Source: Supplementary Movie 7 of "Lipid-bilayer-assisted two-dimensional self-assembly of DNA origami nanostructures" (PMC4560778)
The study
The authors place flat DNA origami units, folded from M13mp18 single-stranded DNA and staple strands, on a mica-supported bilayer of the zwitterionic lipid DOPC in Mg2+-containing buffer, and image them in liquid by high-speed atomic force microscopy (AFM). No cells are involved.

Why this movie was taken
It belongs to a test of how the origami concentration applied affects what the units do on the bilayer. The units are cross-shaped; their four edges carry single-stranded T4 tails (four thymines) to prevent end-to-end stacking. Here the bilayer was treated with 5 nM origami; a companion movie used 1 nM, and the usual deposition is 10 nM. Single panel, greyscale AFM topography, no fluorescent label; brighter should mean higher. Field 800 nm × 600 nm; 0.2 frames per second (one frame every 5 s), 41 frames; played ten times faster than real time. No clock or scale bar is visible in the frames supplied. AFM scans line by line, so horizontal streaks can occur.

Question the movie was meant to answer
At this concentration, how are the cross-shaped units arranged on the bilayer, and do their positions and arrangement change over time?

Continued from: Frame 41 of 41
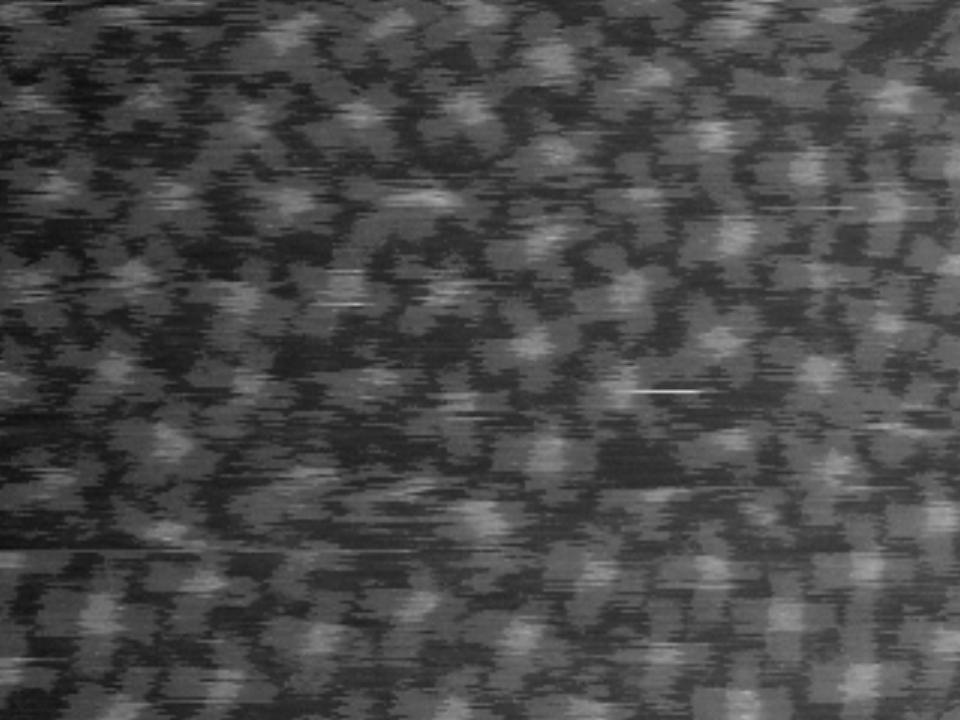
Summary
Cross-shaped DNA origami form a crowded, mobile layer on fluid DOPC. Mg2+ probably bridges DNA to the lipid headgroups, weakly enough for units to slide and turn while staying adsorbed (as in other work, PMC9853508), and the T4 tails limit end-to-end locking. The layer is already well populated at 0 s, and about 60–70 crosses stay in view to 200 s, so rearrangement dominates over arrival.

Motion is intermittent and slows. Early on the typical cross shifts about 20 nm per 5 s. Nearly all sites change between 35 and 40 s, then most hold for 5 s; at 55–60 s much of the layer shifts together, and at 90–95 s cages open widely. By 105 s crosses stack in rows of mixed registry, which tilt and stagger by 120 s. A quiet, mostly staggered spell at 135 s gives way on the left, and a square-like patch set on its corner appears at 145–150 s. From about 165 s a staggered domain at the right persists to the end, with typical shifts of about 10 nm, while the left keeps repacking. Probably diffusion passes free space between neighbours until nested arms confine them.

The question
At 5 nM the crosses lie in a dense layer, nearest neighbours about 75 nm apart, with square-like or staggered domains among irregular gaps (frames 1, 9, 22, 31, 37). Positions and arrangement clearly change, often within one 5 s interval (frames 8 to 9, 19 to 20, 25 to 26). The change is not steady: from frame 34 to 41, 33 of 62 crosses keep their sites, where at most four did in equal stretches begun in the first 90 s. No lattice spans the field. A companion movie of a close-packed layer holds about 76 crosses in an equal field, nearly all in four-fold order and moving only about 2 nm per 5 s, so this layer is close to, but short of, that density. In the 1 nM companion, scanned at one frame per second, units appear mostly as sparse streaks, consistent with freer diffusion. I cannot track every cross or separate diffusion fully from tip pushing.

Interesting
1. The layer slows without gaining units, and its staggered order grows (frames 34–41). I am confident of the slowing, less of its cause: gradual nesting, stronger adhesion or a gentler tip. Longer movies, repeats at several tip forces and a return to a previously unscanned area would separate these.

2. A facing pair at lower right persists from about 85 to 200 s (frames 18–41), mostly 85–100 nm apart, tilting, realigning and sliding as a unit (frames 19 to 20). Weak arm contact despite the T4 tails, or caging, could hold it; moving together while the cage breaks favours contact. I am moderately sure it is the same pair. Longer tails, changed Mg2+ or isolated pairs would help. Its arms often lie along the scan axes, so rotating the scan would check tip alignment.

3. Taller objects persist for tens of seconds, near the right edge and later above and left of centre (frames 17, 26, 41). Overlapping crosses, aggregates or loose material are possible. Height measurements, purified origami and an origami-free bilayer would help.

